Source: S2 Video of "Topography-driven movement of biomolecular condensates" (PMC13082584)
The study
In a cell-free assay (no cells), the authors mix two purified multivalent proteins, PRM4 and SH34-6xHis (40 µM each), which assemble into liquid condensates above microstructured PDMS surfaces clad with a lipid membrane. They test how surface shape and membrane attachment affect condensate behaviour. The grooves are about 7 µm deep and 10 µm wide.

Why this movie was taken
It covers the strong-attachment condition. The DOPC membrane contains 4% DGS-NTA, a lipid that binds the histidine tag on SH34. Yellow is condensate protein (5% of PRM4 carries AF488); magenta is the membrane (Fast-DiI). The movie has planar confocal views, taken 1 µm above the top of the grooved surface, and a three-dimensional reconstruction from confocal images. In the planar view, brighter yellow marks condensates on the upper level; weaker signal marks condensates inside the grooves, out of focus. The printed clock starts at 00:53:40 (apparently h:min:s; in this study time normally counts from protein addition); the last frame, a 3D view, has no clock. Scale bar 20 µm.

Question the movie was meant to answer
How do condensates that bind the membrane strongly behave over time on a grooved surface, on the upper level and in the grooves?

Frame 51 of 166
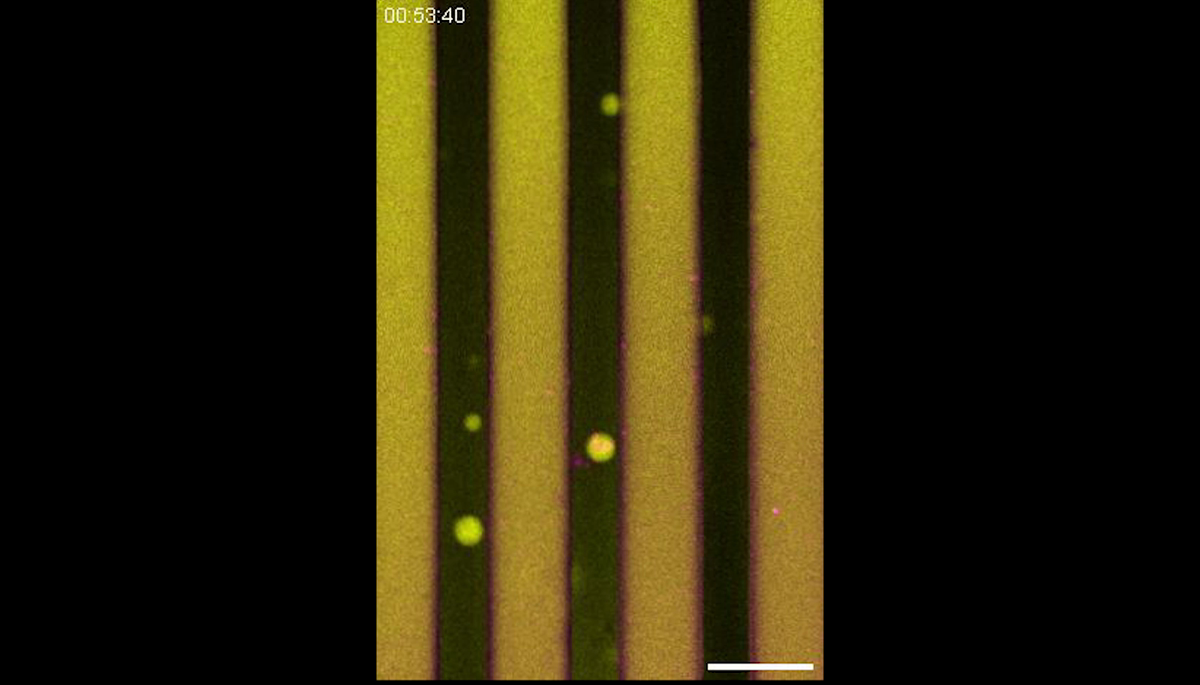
Two purified proteins, PRM4 and SH34, build a liquid here without any cell. Each carries four copies of its binding module, proline-rich motifs on PRM4 and SH3 domains on SH34, so weak, reversible bonds link them into a network that separates from the dilute solution. SH34's histidine tag also grips DGS-NTA in the fluid membrane, so wetting lowers the interfacial energy and competes with the surface tension that rounds droplets. The experiment asks how a strongly wetting liquid copes with sharp ridge edges and 7 µm deep grooves.

At 53:40 the protein already covers the flat ridge tops almost evenly, probably as a merged condensate film, although a dense adsorbed protein layer could contribute. This coverage stops at the ridge edges, consistent with pinning there, where Fast-DiI marks the membrane turning down the walls. Over the grooves, signal is faint and differs slightly between grooves; condensate below focus could explain it, but this plane cannot show how full they are. A few round condensates, up to about 5 µm across, lie within the groove outlines, so some liquid has not joined the ridge layer. One also carries Fast-DiI, perhaps from attached lipid debris or vesicles.

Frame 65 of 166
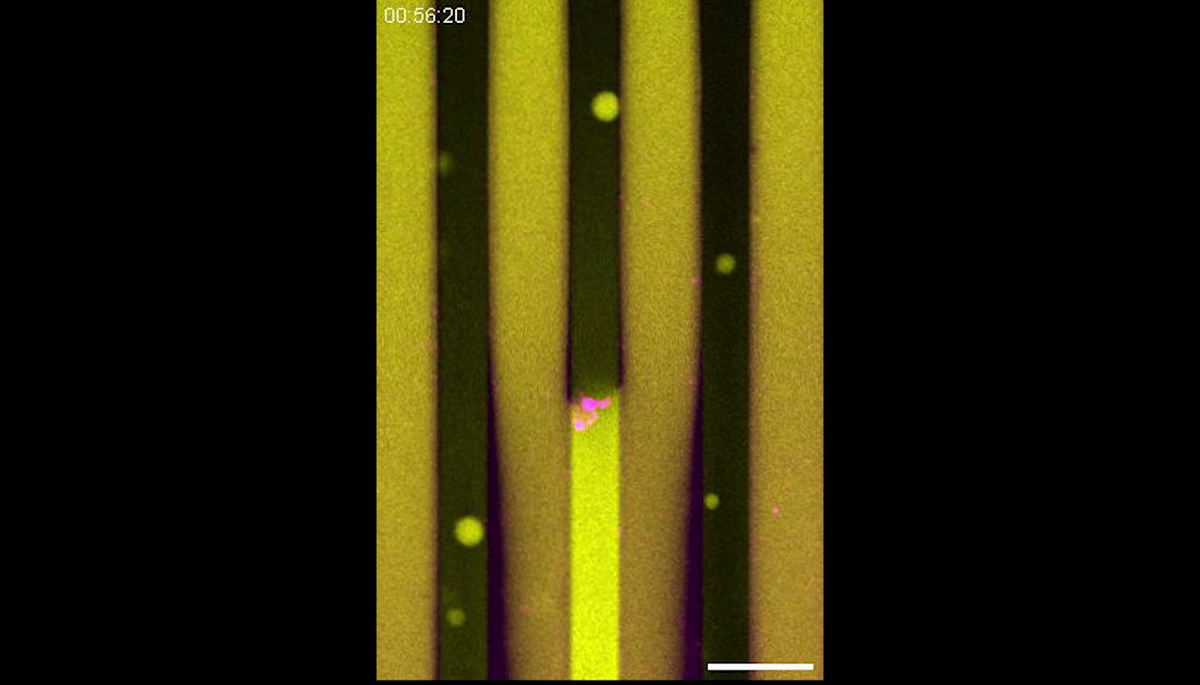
The pinned ridge films are giving way: condensate in the central groove has joined the films on its two neighbouring ridges, and the junction is zipping along the groove. Its front enters by 55:00 and covers about 45 µm by 56:20, near 0.6 µm/s. Behind it, condensate reaches the focal plane. Meanwhile the two joined films let go of their far edges, baring Fast-DiI-labelled membrane in wedges that are widest where joining happened first. This movement shows that the ridge coverage is largely mobile liquid, making a purely adsorbed layer unlikely.

The groove liquid responds before it joins. At 54:20 its signal is already about a fifth higher near the end where the front then enters, and a droplet nearly 6 µm across sits there. From 55:00 to 56:20 the groove 20–45 µm ahead of the front is 20–40% brighter than at the start, while the outer grooves mostly change by under 10%. Its surface is probably rising as liquid is displaced along the groove, until it touches the film edges. Merging would then remove interface with the dilute solution, and surface tension would draw ridge liquid inward, overcoming pinning and adhesion. The lipid clump supports flow along the groove: it starts to move while the front is still almost 20 µm away, and has drifted about 8 µm in the joining direction when engulfed.

The lipid-associated droplet is gone by 55:00, perhaps fused below. Outer grooves still hold separate droplets and have not joined.

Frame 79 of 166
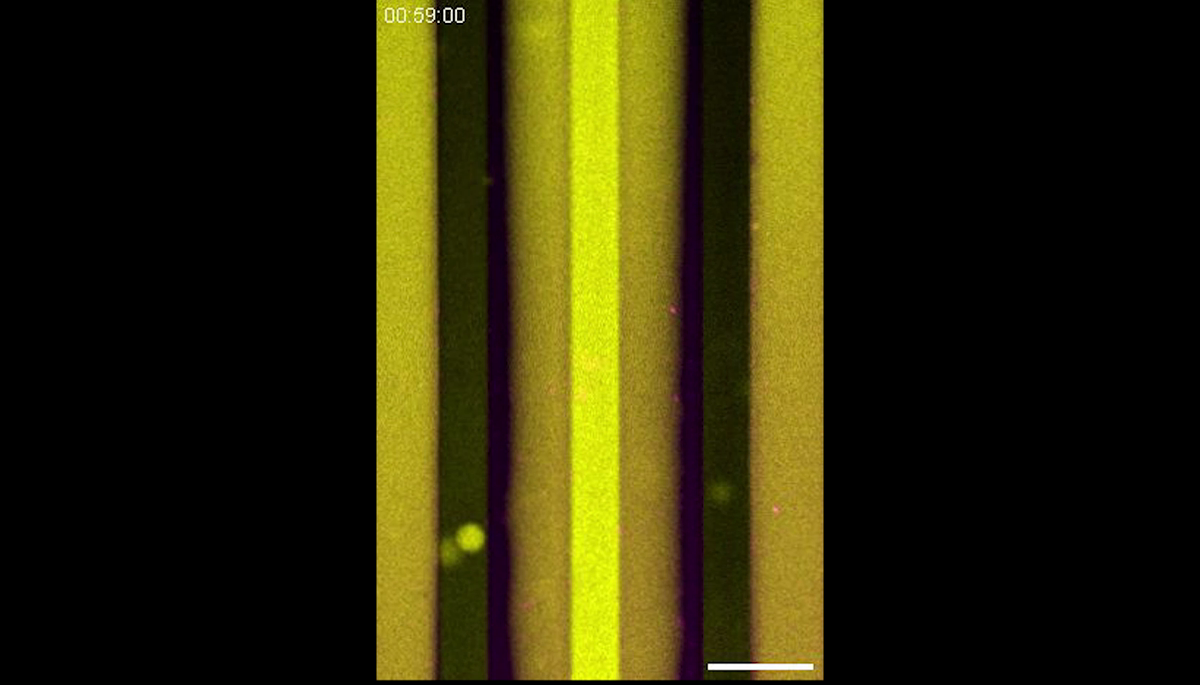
The junction has finished zipping: its front kept a fairly steady 0.5–0.7 µm/s and left the field soon after 58:20, so one condensate now spans the central groove and both neighbouring ridges. The steady speed suggests that each newly joined stretch supplies the capillary pull for the next. The engulfed lipid clump is carried another 7 µm or so in the joining direction by 57:00, at less than a third of the front's speed, then shifts only 1–2 µm more while the front runs on for over 50 µm. Groove liquid therefore appears to be pushed or drawn along the groove as the junction passes and then nearly stops, unless the clump has caught on the wall. The front itself outruns that flow, which favours supply mainly from the ridges beside each stretch.

The ridge films retract roughly symmetrically, and the wedges have become nearly parallel strips of bare Fast-DiI-labelled membrane, 3–5 µm wide. Where joining happened earliest, the strips have widened only slightly since 56:20. Retraction is therefore slowing, probably because DGS-NTA adhesion balances the inward pull. The outermost ridge films remain pinned. Droplets come and go along the outer grooves, which have not joined.

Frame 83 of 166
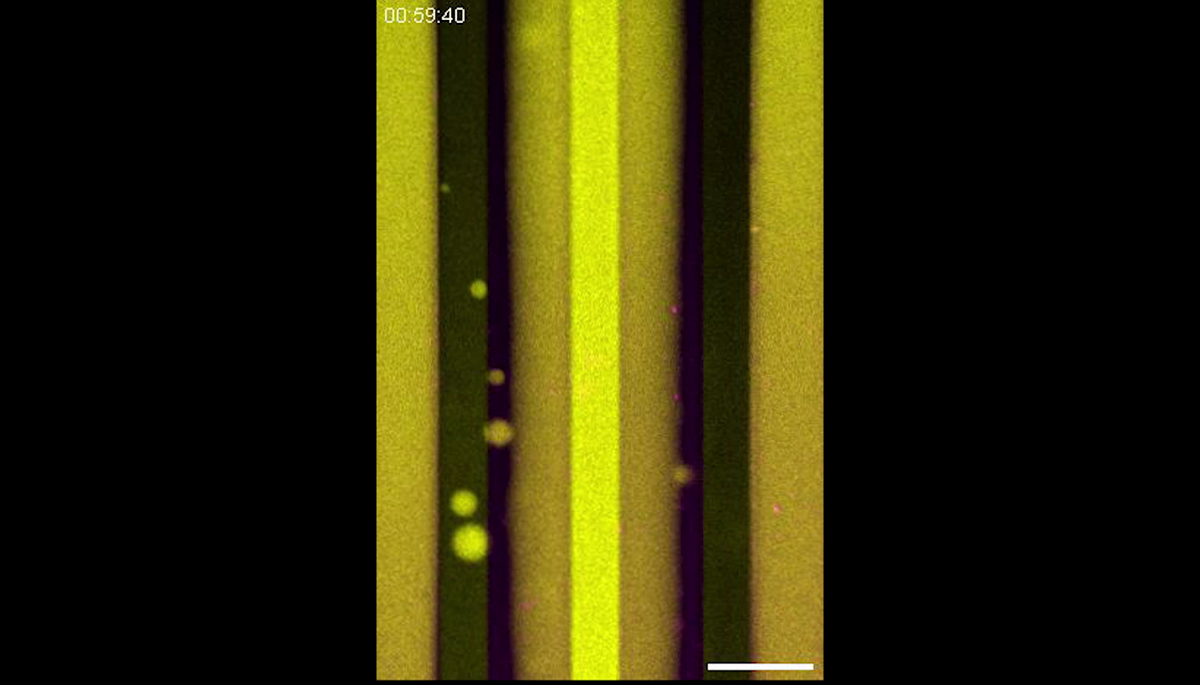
The retracted condensate has nearly stopped moving, while fresh liquid now reaches the surface around it. Between 59:00 and 59:40 the film edges shift by less than about 0.5 µm, mostly where joining came last, which supports the idea that membrane adhesion now balances the inward pull.

Several round droplets appear, and two of them, about 3 and 5 µm across, sit over bare membrane beside one film; another touches the opposite film's edge. Droplets this large within 40 s were more likely brought in by settling or drifting than newly nucleated. They are still round, so at this height they have not visibly spread or merged. In an outer groove, one droplet now looks about 7 µm wide and its dim neighbour is gone, consistent with fusion, though a change of height could look similar.

Droplets over ridges look dimmer than those over grooves, as the films do, so this contrast probably reflects optics or sectioning more than protein concentration.

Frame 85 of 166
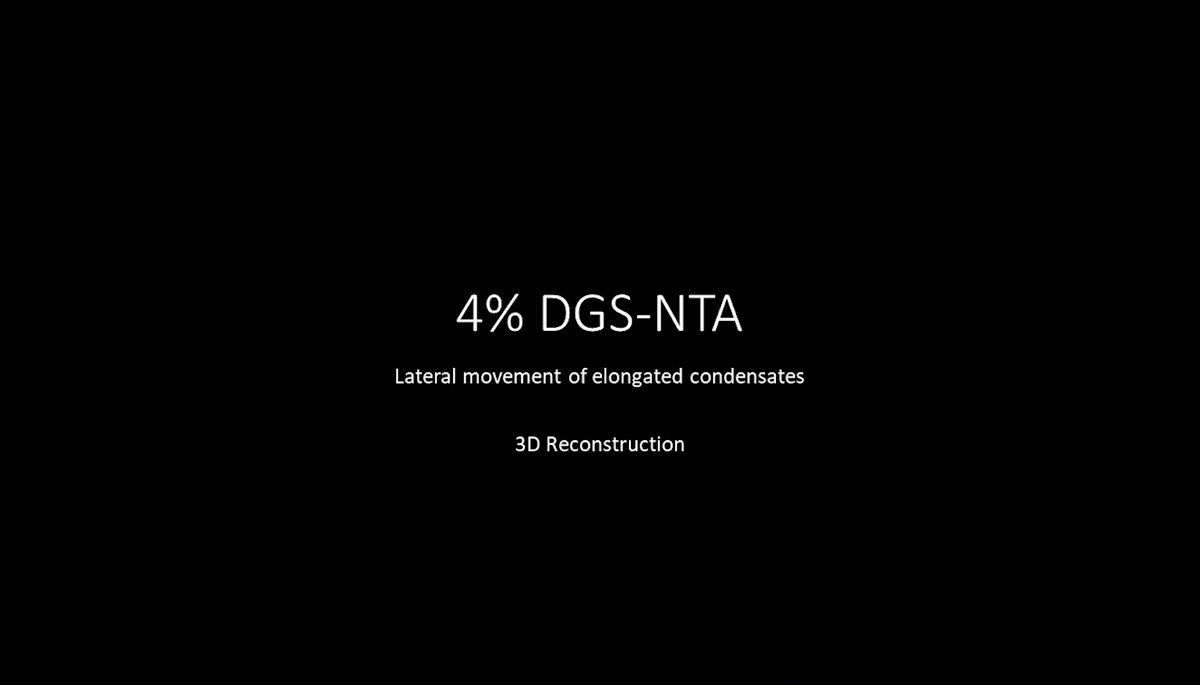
The condensates show no new behaviour here, because the planar series has ended at 59:40 and a title card introduces a three-dimensional reconstruction, still at 4% DGS-NTA. The authors call the event "lateral movement of elongated condensates", which fits the reading that the ridge films are mobile liquid drawn sideways over the membrane, though a caption is not independent evidence.

A view in depth could test what one plane could not: whether condensate fills the central groove to its floor, how thick the ridge films are, and whether their retracted edges meet the membrane at a shallower angle than the pinned ones. It could also show how much liquid the unjoined outer grooves hold. The card does not say whether the reconstruction covers the same field or time.

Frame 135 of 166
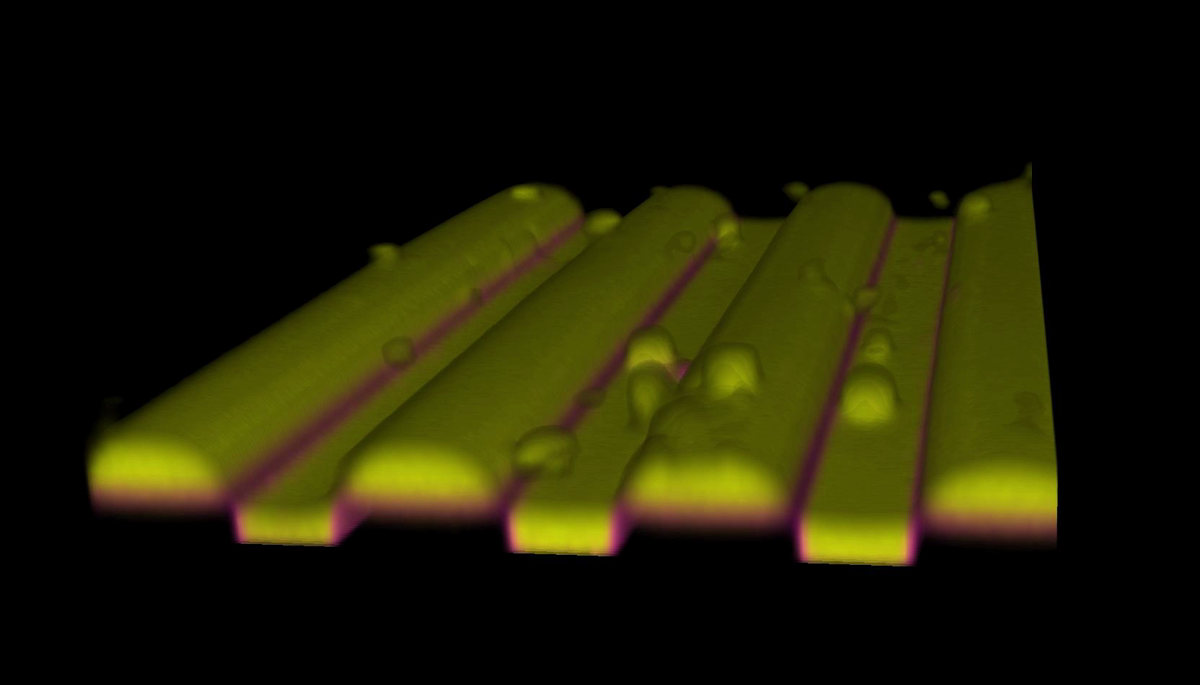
The condensates store curvature on the ridges and little in the grooves. In cross-section each ridge carries a smooth dome, probably several micrometres tall, so "film" was too thin a word. The domes end near the ridge edges, as pinning predicts; in related work, membrane-clad microstructures also act as pins for condensate outlines (PMC11036382). All three grooves hold continuous condensate with a nearly flat surface below the domes, while Fast-DiI-labelled membrane separates the two levels. The volume seems to be cut off above the groove floor, so filling to the bottom remains untested.

No groove has joined and no wide bare strip is present. The lipid clump with its droplets in the central groove and the single large droplet resting in an outer groove match the planar view near 53:40, seen left–right reversed, so this is very probably the same field before merging. One droplet group lies against a neighbouring dome, so a droplet could also bridge the gap, besides any general rise of the groove liquid. Once connected, higher Laplace pressure in a dome would push its liquid into the flatter groove, which would explain the sideways retraction.

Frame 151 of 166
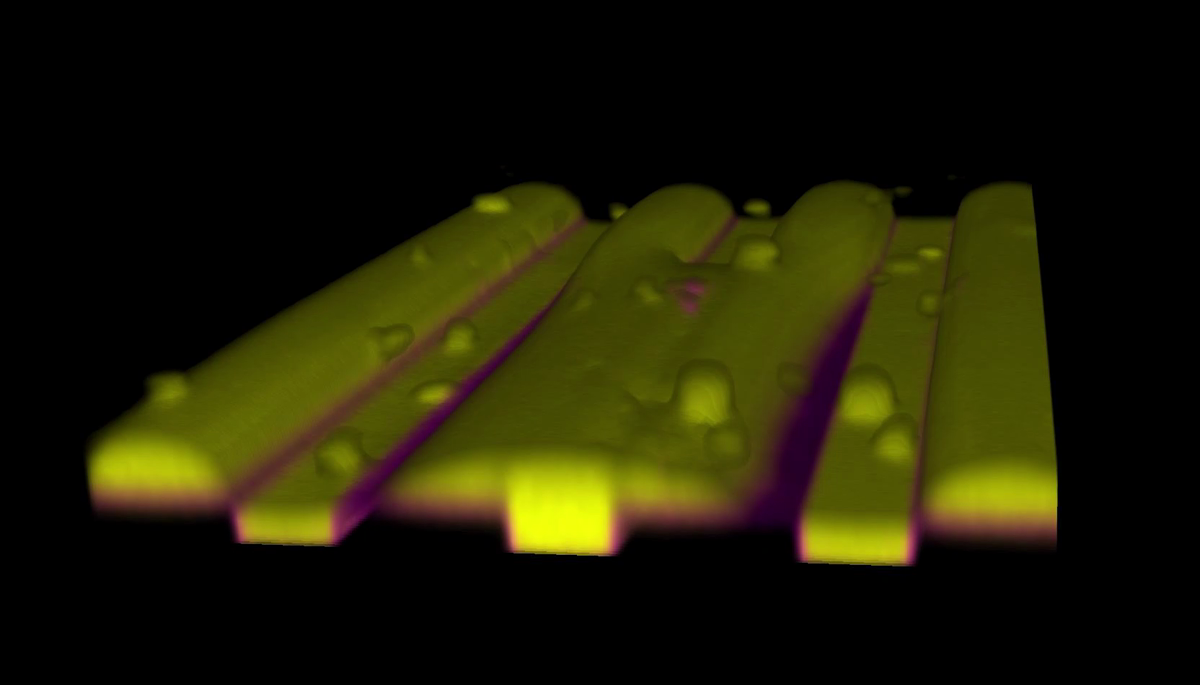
The domes are draining into the central groove as joining advances, which supports the Laplace-pressure explanation. Just before joining, the central groove condensate bulges upward at the near end; one volume later it is level with the ridges and connected to both domes there, although the front may already have been approaching from beyond the volume. It has since risen into a broad, low crown continuous with both ridges, while the liquid on those ridges has thinned. Their outer edges have slid inward, baring Fast-DiI-labelled membrane. These receding edges taper to a much shallower angle than the pinned domes, as expected if DGS-NTA binding resists dewetting. Ahead of the front, both domes still stand tall and pinned, so each stretch empties only once it is connected.

The droplets touching a dome beside the lipid clump stayed separate until the front arrived, so that cluster was not the trigger; the bulge at the near end, perhaps a fused droplet or swollen groove liquid, is a better candidate. The front has now passed the clump, which lies at the raised condensate surface and has been carried along the groove with the joining direction. Liquid near the front therefore moves along the groove as well as sideways from the domes.

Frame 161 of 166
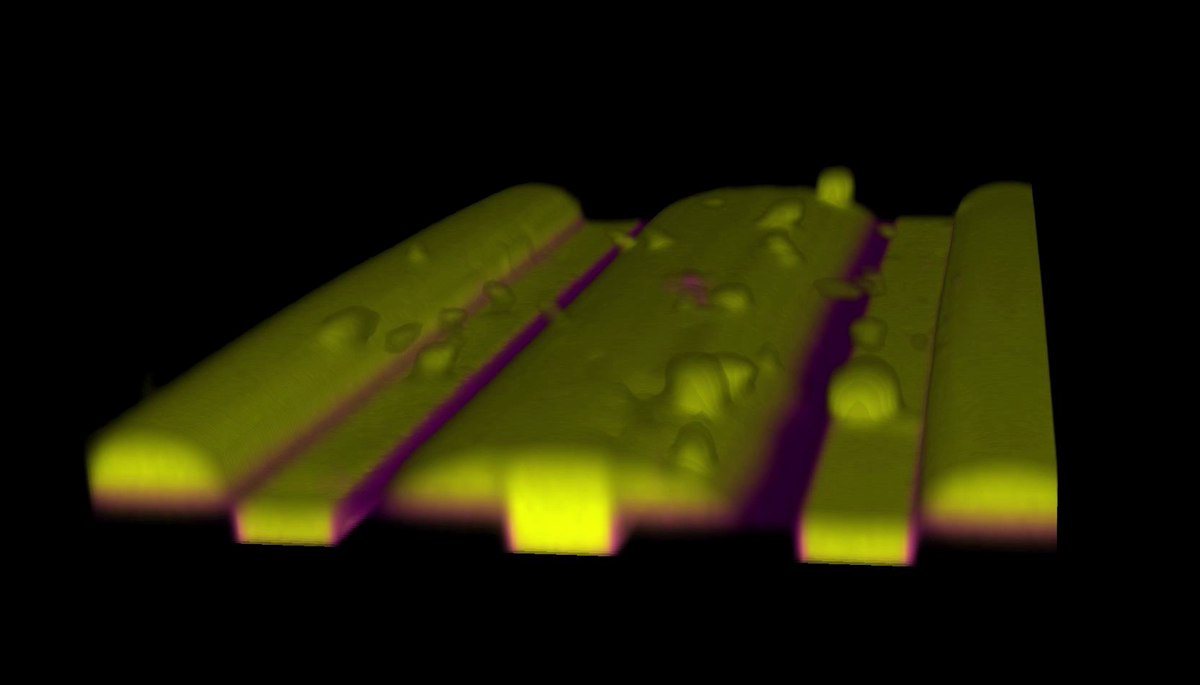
The central condensate finishes joining, then relaxes into one broad strip that spans the groove and both neighbouring ridges. At the far end, two separate domes first give way to a nearly flat-topped bridge with a slight dip, then to a single smooth crown. Surface tension is probably filling the dip with dome liquid, since joining is quick and rounding follows. Both outer edges have now let go along the full length, baring Fast-DiI-labelled membrane, while at the near end they hardly move, again consistent with DGS-NTA adhesion halting retraction. The lipid clump has now almost stopped, so flow along the groove there has died away behind the front. The outermost domes remain tall and pinned, and their grooves unjoined.

Droplets keep arriving, but contact does not guarantee prompt fusion: one large droplet on the crown persists throughout as a bump, and another rests in the neighbouring groove, apparently on its condensate. A thin layer of dilute solution draining slowly beneath them could explain this, or a lipid coat too faint to see. Two droplets overhanging a bare strip disappear as the groove droplet seems to enlarge. The matching planar view at 59:00 shows that droplet little changed in width, with a dim neighbour pressed against it, so the larger bump is probably a touching pair rather than completed fusion.

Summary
PRM4 and SH34 form a liquid network through many weak, reversible bonds, while SH34's histidine tag binds DGS-NTA in the membrane. The liquid must balance surface tension, membrane adhesion and pinning at ridge edges. At 53:40, separate condensates cover the ridges. The unclocked reconstruction, very probably the same field from about 53:40 to 59:00 seen mirror-reversed, shows them as tall domes pinned near the ridge edges, above flatter condensates in all three grooves.

By 55:00, the central groove condensate has begun joining both neighbouring domes. The junction zips along at 0.5–0.7 µm/s and leaves the field soon after 58:20. Groove signal rises ahead of the front, so the groove liquid probably swells before it touches the domes. Each dome drains toward the groove only where connected, probably because its higher Laplace pressure drives liquid into the flatter groove. The outer edges retract, baring strips of membrane 3–5 µm wide by 59:00, then nearly stop by 59:40. One broad, low crown remains across two ridges and a groove, while the outermost domes stay pinned and droplets keep arriving.

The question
The movie answers partly. Strongly attached condensates on the upper level begin as long domes confined to single ridges, while groove condensates lie lower and flatter (frames 51 and 135). They stay mobile: once groove and ridge liquid connect, the domes slide sideways, merge across the central groove and bare the membrane behind them (frames 65–83 and 151–161). The outer grooves stay unjoined, so this outcome was neither simultaneous nor universal.

A bulge of groove liquid precedes joining at the near end, but whether it started the event is unclear, since the front may have come from outside the field. The groove floor seems to be cut off, and only one joining event appears. The study's companion side views give a partial comparison: without DGS-NTA a condensate lifts out of its groove, while at 2% it stays in, later joins the ridge liquid and also draws its outer edges inward, ending with nearly upright edges. Joining and retraction are therefore not unique to 4%; the shallow edges may be, but single examples cannot show that DGS-NTA causes them, the pinning or the slowed retraction.

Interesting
1. Joining spreads steadily and faster than the liquid it moves. A lipid clump in the groove starts moving before the front arrives, travels about 16 µm along the groove, then nearly stops, while the front runs on. Liquid pushed ahead may lift the groove surface into contact with the next stretch of dome, making fusion self-propagating. I am moderately sure of the flow, less of its role, since brightness is an indirect measure of height. Tracer beads, or photobleaching a stripe on one dome, would show where the liquid goes.

2. Retracting edges become shallow and stop, leaving bare membrane. This suggests contact-angle hysteresis, perhaps from NTA–histidine binding, although slow relaxation toward equilibrium is possible. On flat membranes, more DGS-NTA lowers the contact angle (PMC11036382), which fits shallower edges at 4% than at 2%. I am moderately sure of the arrest, less of its cause. Varying DGS-NTA, adding imidazole and measuring edge angles for longer would test it; labelled NTA lipid could show whether binding sites remain in the bare strips.

3. A large droplet persists on the merged crown, and another stays nearly 6 µm wide in an outer groove for almost five minutes, without visibly fusing with the condensate beneath, although groove and ridge condensates do fuse. A trapped layer of dilute solution or a lipid coat could delay it. I am unsure, because the reconstruction may hide a gap. Faster, higher-resolution imaging with a brighter lipid dye and two-colour droplets would help.

